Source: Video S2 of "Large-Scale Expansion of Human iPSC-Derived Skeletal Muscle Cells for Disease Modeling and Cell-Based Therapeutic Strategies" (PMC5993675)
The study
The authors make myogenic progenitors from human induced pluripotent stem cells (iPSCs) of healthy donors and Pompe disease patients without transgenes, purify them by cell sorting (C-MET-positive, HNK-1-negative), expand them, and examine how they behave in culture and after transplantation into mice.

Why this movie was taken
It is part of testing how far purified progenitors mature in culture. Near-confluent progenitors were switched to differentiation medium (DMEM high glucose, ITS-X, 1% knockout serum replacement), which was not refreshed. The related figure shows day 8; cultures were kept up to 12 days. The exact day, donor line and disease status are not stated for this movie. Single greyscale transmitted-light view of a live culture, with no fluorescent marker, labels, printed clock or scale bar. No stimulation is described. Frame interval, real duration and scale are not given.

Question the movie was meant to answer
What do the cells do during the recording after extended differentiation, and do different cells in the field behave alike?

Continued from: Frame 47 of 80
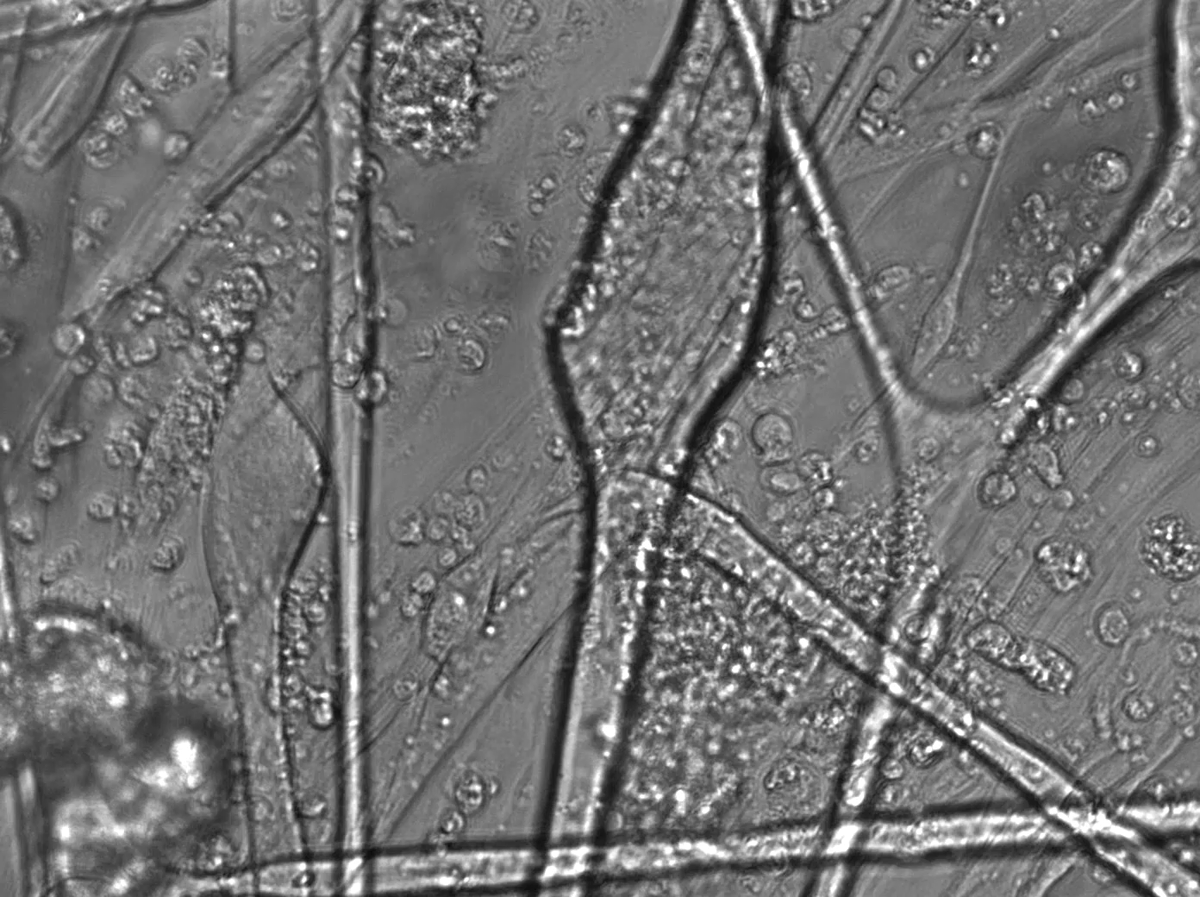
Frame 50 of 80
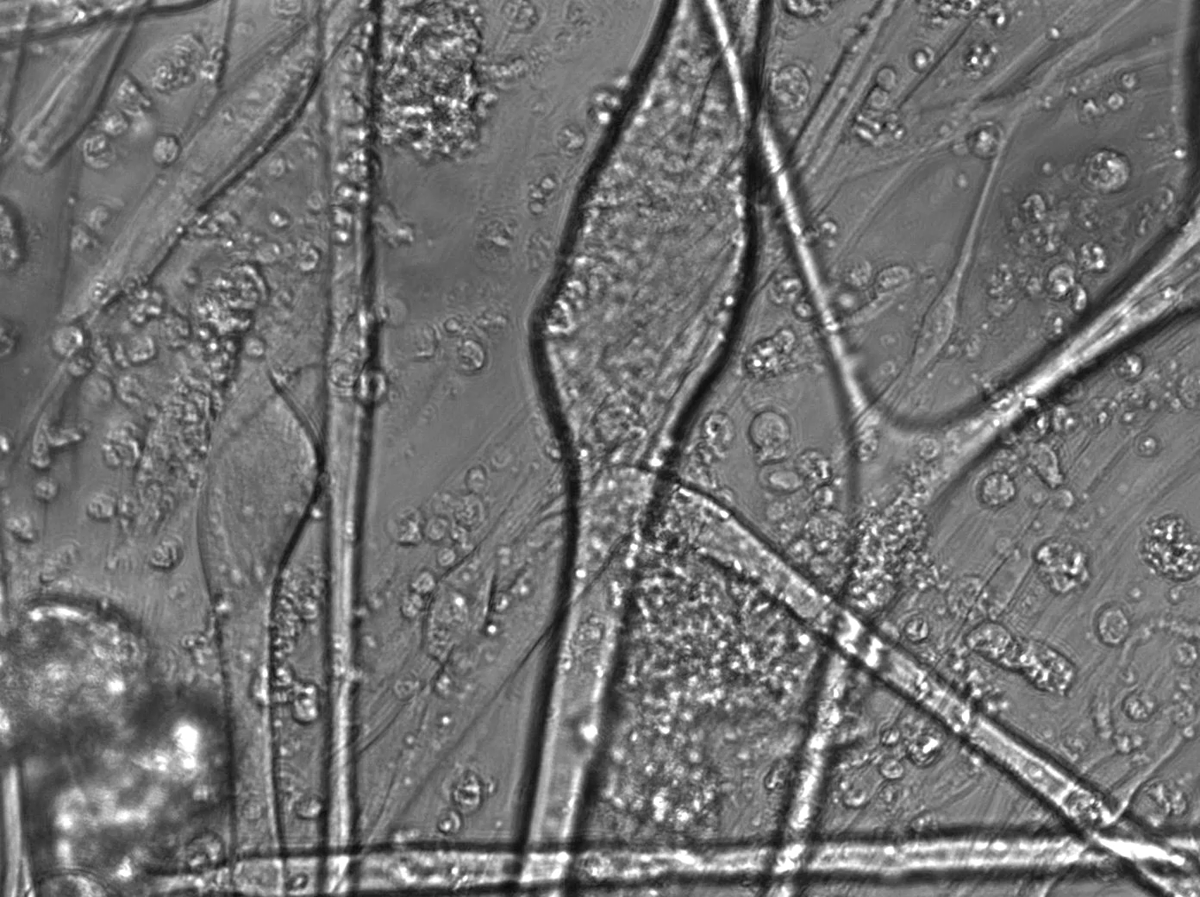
The branched myotube passes the peak of its sixth recorded contraction and begins relaxing, before any new beat. Its junction first advances further toward the thick arm while the fork retreats slightly outward, so limbs beyond the fork may share the load. The junction then recoils, further in the last interval, while the fork moves to the edge of view. Declining myosin force and elastic pull from the branches fit this; the trunk slides back up the nearly still oblique tube.

The broad tube edges outward throughout and moves most during the recoil. Its upper bead and stalk granule move apart again by about 2% and its puckered shoulder smooths out, as expected if it had shortened with the beat and is now letting go. The transverse tube stays raised until the trunk's large return, then swings down, supporting passive towing. The out-of-focus clump shifts only during the initial pull and barely follows the recoil. The spindle-shaped cell beside the junction remains anchored, with no clear contraction, so contractile behaviour differs between cells.

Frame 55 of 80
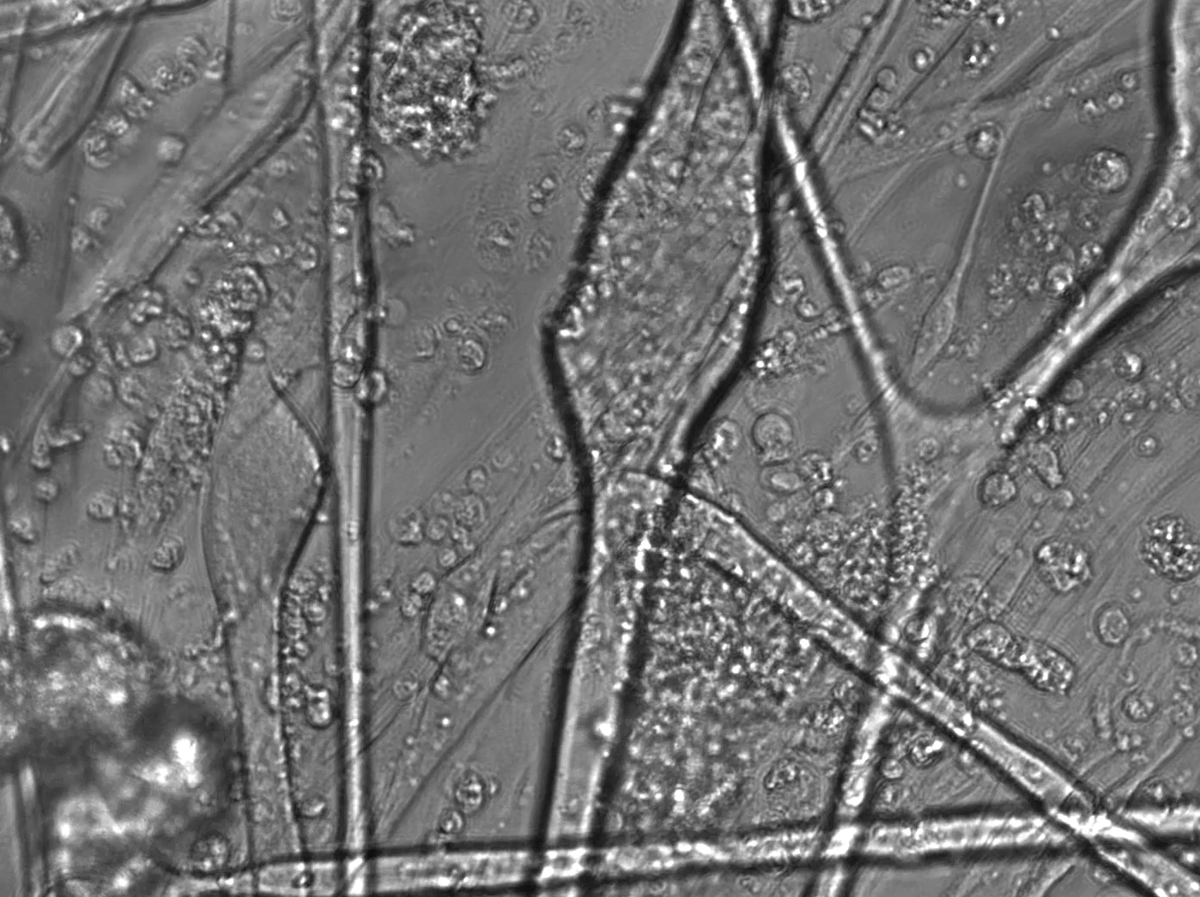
The branched myotube finishes relaxing, rests briefly, then fires a seventh recorded contraction. Its junction recoils most in the first interval, creeps, and is nearly still before jumping toward the thick arm, which had become slack. The fork, whose upper limb had stayed at the edge of view, moves inward in the same single interval. The arm's ends therefore converge, again supporting shortening by its own myosin.

This beat comes eight frames after the last onset, so the preceding long pause was not the start of a progressive slowdown. Membrane excitability and calcium handling probably recover well enough for repeated but irregular firing; neither is measured.

The broad tube holds nearly still through most of the recoil, then shifts with the new beat, and its upper bead and stalk granule again draw 2–3% closer as its shoulder begins to pucker, so it probably shortens too. The narrow tube swings mainly at its lower end and the transverse tube rises nearer the trunk, favouring towing in those two. The oblique tube and anchored spindle cell barely respond, and the out-of-focus clump shifts modestly.

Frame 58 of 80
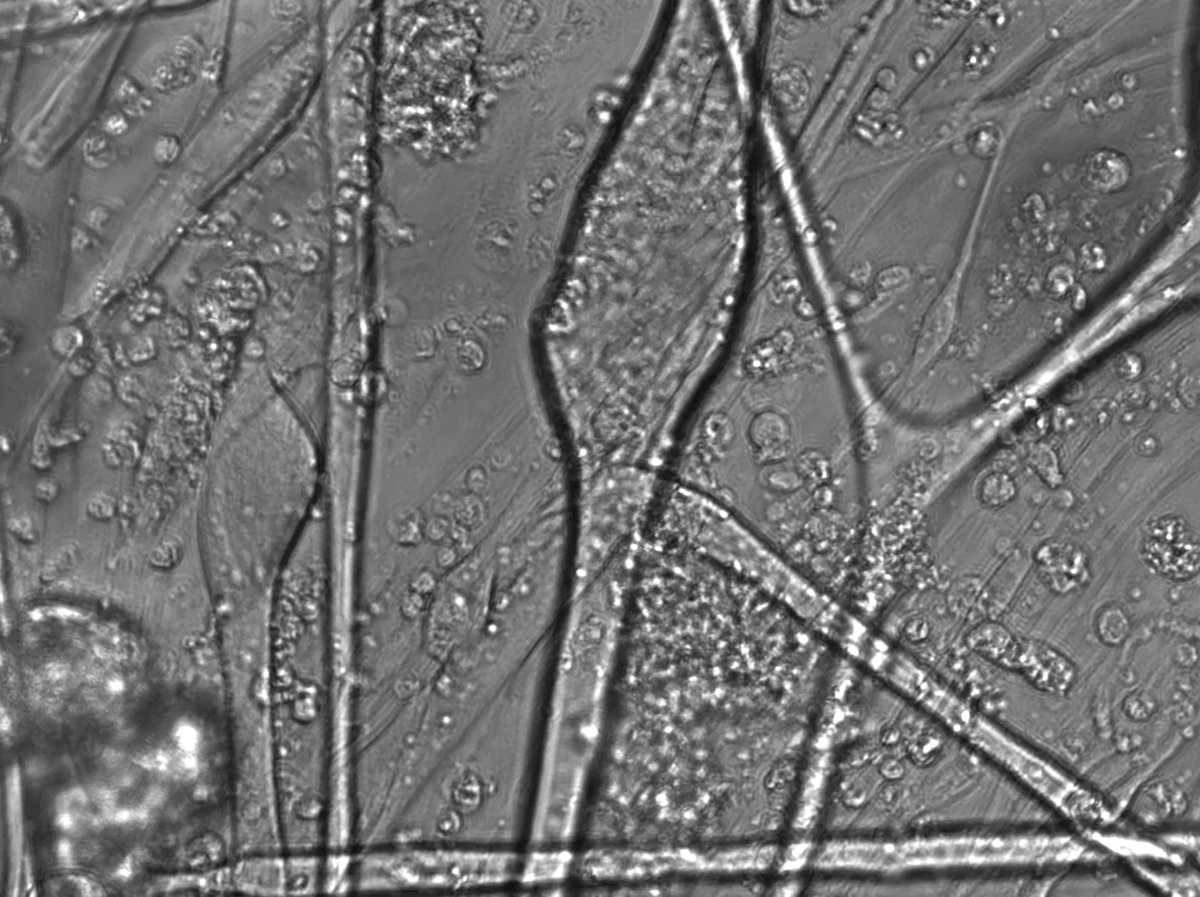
The branched myotube completes the pull of its seventh recorded contraction, holds near its peak, then relaxes. Its junction advances in the first interval and almost stalls in the second, but the fork at the thick arm's far end already moves outward during both. Limbs beyond the fork are therefore probably still pulling, or the arm's own force is beginning to fade, before the junction recoils sharply in the third interval. This brief hold before release fits a twitch in which myosin force outlasts the fast onset, though calcium is not measured.

The broad tube peaks with its shoulder puckered, then gives back about half of its shift while the junction still holds, and the narrow tube's lower end returns at the same time. They again let go ahead of the branched tube, so its recoil did not start their return. The transverse tube swings down as the trunk returns along the nearly still oblique tube, again favouring towing. The spindle cell's lower end is nudged during the pull and springs back, while its body stays fixed, so it is tethered or brushed by the junction; nothing suggests it contracts. The out-of-focus clump barely moves.

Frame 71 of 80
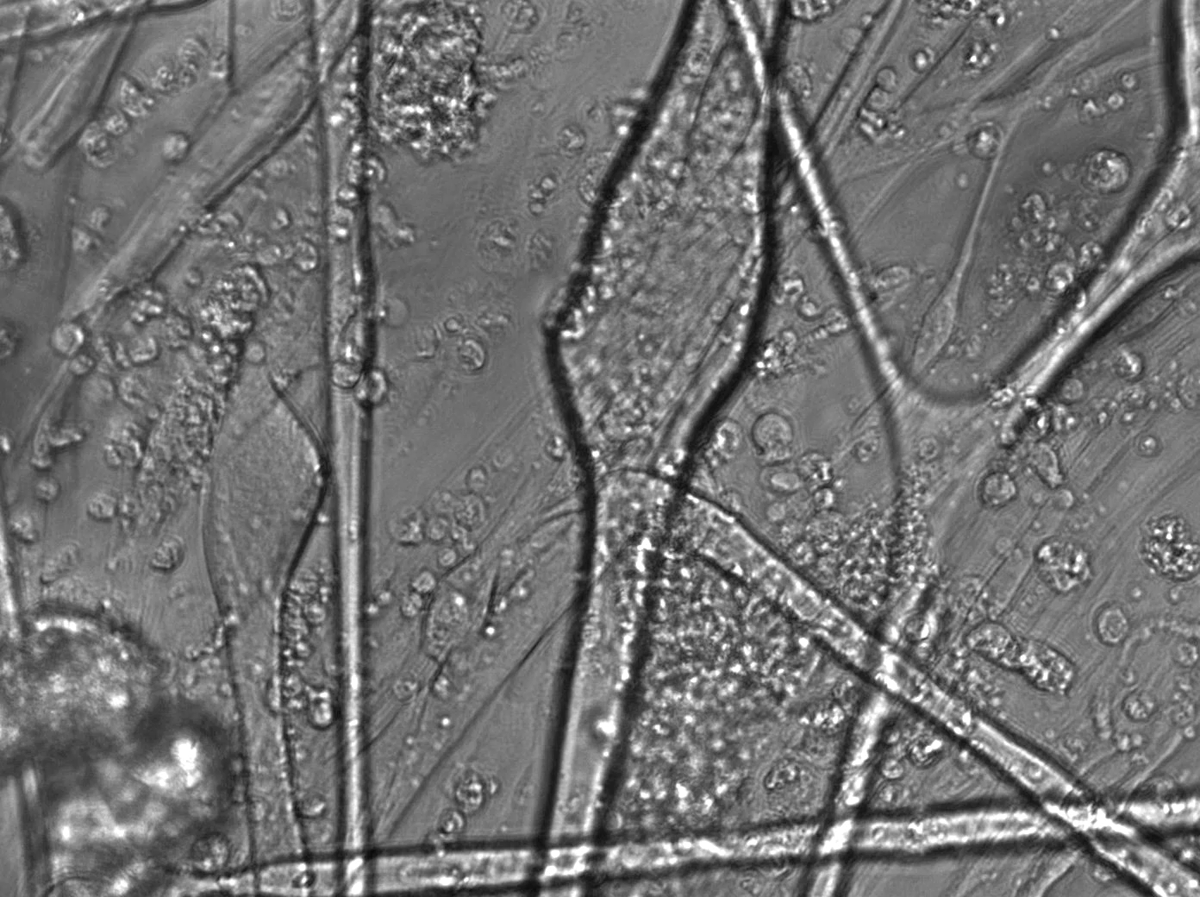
The branched myotube finishes relaxing, stays quiet through the longest pause recorded, then contracts for the eighth time. Most of its remaining recoil comes early and then tapers to a creep, and the thick arm hangs slack until the junction jumps toward it. The fork moves back inward at the same time, so the arm's ends converge and its own myosin is again the likely source of force. This onset comes 16 frames after the last, following a gap of only eight. Spontaneous depolarisation at irregular times remains the better guess than a fixed pacemaker.

The broad, narrow and transverse tubes stay almost still through the pause and move only with the new beat, strengthening the case for coupling or a shared trigger. The broad tube draws its upper bead and stalk granule about 3% closer and puckers at its shoulder, after those points had held the same spacing all through the pause, so it probably shortens as well. The narrow tube tilts and the transverse tube rises near the trunk, which favours towing for them. The trunk slides down the oblique tube, which moves little, and the spindle cell still shows no contraction.

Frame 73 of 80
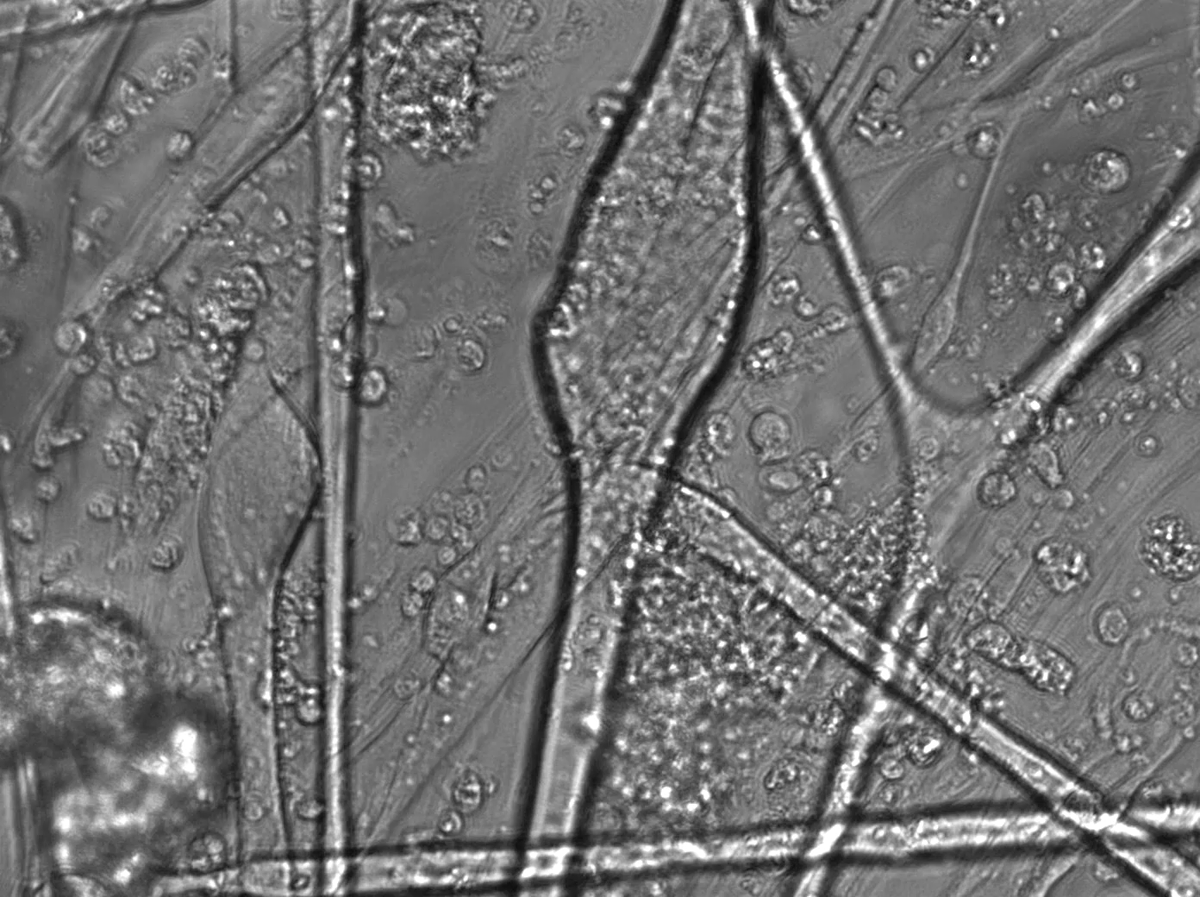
The branched myotube pulls a little further in its eighth recorded contraction, then is already relaxing one interval later. Its junction advances toward the thick arm while the fork at the arm's far end edges outward, so this last pull need not mean further shortening of the arm; limbs beyond the fork may be carrying it. The junction then recoils to about where it began, the fork leaves view and the trunk slides back up the nearly still oblique tube. No plateau appears this time, unlike in the seventh beat, although sampling this coarse could miss a brief one. Contraction and release after the longest pause look otherwise ordinary, so rest has not obviously changed the twitch.

The narrow tube's lower end edges outward a little before the recoil, but both it and the broad tube make most of their return during it, so their order is unclear in this beat. The broad tube's shoulder is still puckered at the peak and smooths as it returns, as if force in it is fading too. The transverse tube rises, then drops with the trunk, again favouring towing. The out-of-focus clump and spindle cell barely respond.

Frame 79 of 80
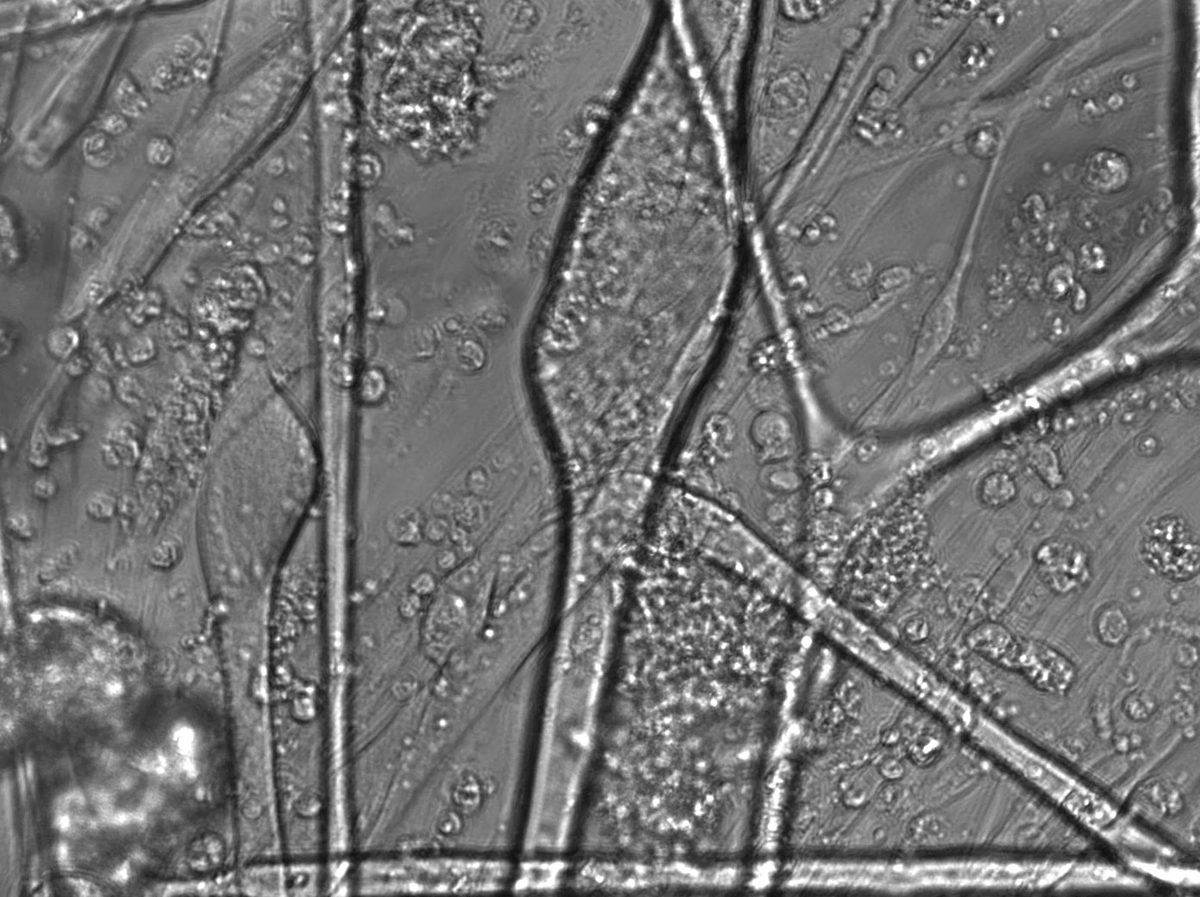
The branched myotube finishes relaxing from its eighth recorded contraction and comes to rest. Its junction recoils fastest at first and is nearly still over the last three frame intervals. The trunk slides back up the oblique tube, uncovering the granular patch, and the upper branch slides back across the broad tube's edge.

The fork at the thick arm's far end also returns into view and moves the same way as the junction, so limbs beyond it are probably releasing their pull too. The fork's entry alone therefore does not show the arm shortening; only convergence with the junction does.

The transverse tube drops mostly in the first interval, as if towed, while the broad tube settles slightly sideways as its bead and stalk granule slowly regain their spacing. The spindle cell and out-of-focus clump barely respond. Overall, repeated, irregular and reversible contraction points to a working contractile apparatus, but behaviour is unequal: the branched tube clearly contracts, the broad tube or muscle attached to it supplies force of its own, some tubes could simply be carried, and the spindle cell shows no contraction. Spontaneous depolarisation and calcium release remain probable, unmeasured causes.

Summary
These iPSC-derived human progenitors have formed myotubes, and at least two sources of contraction act in the field with no described stimulus. In muscle generally, depolarisation releases calcium from the sarcoplasmic reticulum, myosin pulls on actin, and calcium reuptake ends the twitch; none of these steps was measured here. A branched myotube contracted eight times, with pulls first seen at frames 2, 13, 20, 25, 33, 47, 55 and 71 (real time unknown), so gaps ranged from five to 16 frames. Each beat pulled its junction quickly toward the thick arm, and in most beats both ends of that arm converged, so its own myosin probably shortened it, with help from limbs beyond the fork. Recoil was fast at first, then tapered, as expected when stretched branches and anchors pull back against fading force. The broad tube moved with every beat but usually ahead of the branched tube, and once, at frames 28–29, it and the narrow tube pulsed while the branched tube was relaxing. The transverse tube's trunk end looked towed. The oblique tube, spindle cell body and substrate vesicles stayed nearly still.

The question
The movie answers partly. It clearly shows that some cells contract repeatedly and reversibly after extended differentiation, as other human pluripotent stem cell-derived myotubes do spontaneously in culture [PMC5760720]: compare rest in frame 12 with contraction in frame 13, early re-contraction in frame 25 and relaxation in frame 79. Arm shortening is well supported at frames 33–34 and 46–47. Cells do not behave alike: the branched tube makes large excursions, the broad tube smaller and earlier ones, and the oblique tube and spindle cell hardly move. The movie cannot show exactly how many tubes fire themselves, because force from beyond the field can be passed along shared anchors, and stillness may reflect firm anchorage. Nor does it establish sarcomeres, calcium release, differentiation day or any effect of disease status.

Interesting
First, beating is irregular: the gaps were 11, 7, 5, 8, 14, 8 and 16 frames. Unstable membrane excitability could cause this. Irregularity is well supported; slowing is weak, since short and long gaps alternate. Longer recordings with voltage or calcium dyes, before and after fresh medium, would test both.

Second, the broad tube is not simply towed by the branched one. It starts moving at frame 12 while the branched tube rests, makes most of its shift first at frames 25 and 33, usually lets go first, and pulses alone at frames 28–29. In several beats a bead and a granule along it also draw 2–5% closer and its shoulder puckers. Independent force is well supported; whether it comes from the broad tube or from muscle beyond the field is not, as tilting could mimic some shortening. The out-of-focus clump's large, separate jump at frames 5–6 suggests a further unseen contraction. Calcium imaging, a wider field, or cutting one contact by laser would separate these.

Third, the branched tube's resting position changed early and then held. Its junction did not return to its frame 1 position after the first beat, the fork rested out of view until the second beat and in view afterwards, and later rests agree to within about a tenth of a beat's excursion. An anchor that slipped or resettled during the first two beats is more likely than slow creep or residual tension, but that is a guess; tracking the far attachments would test it.

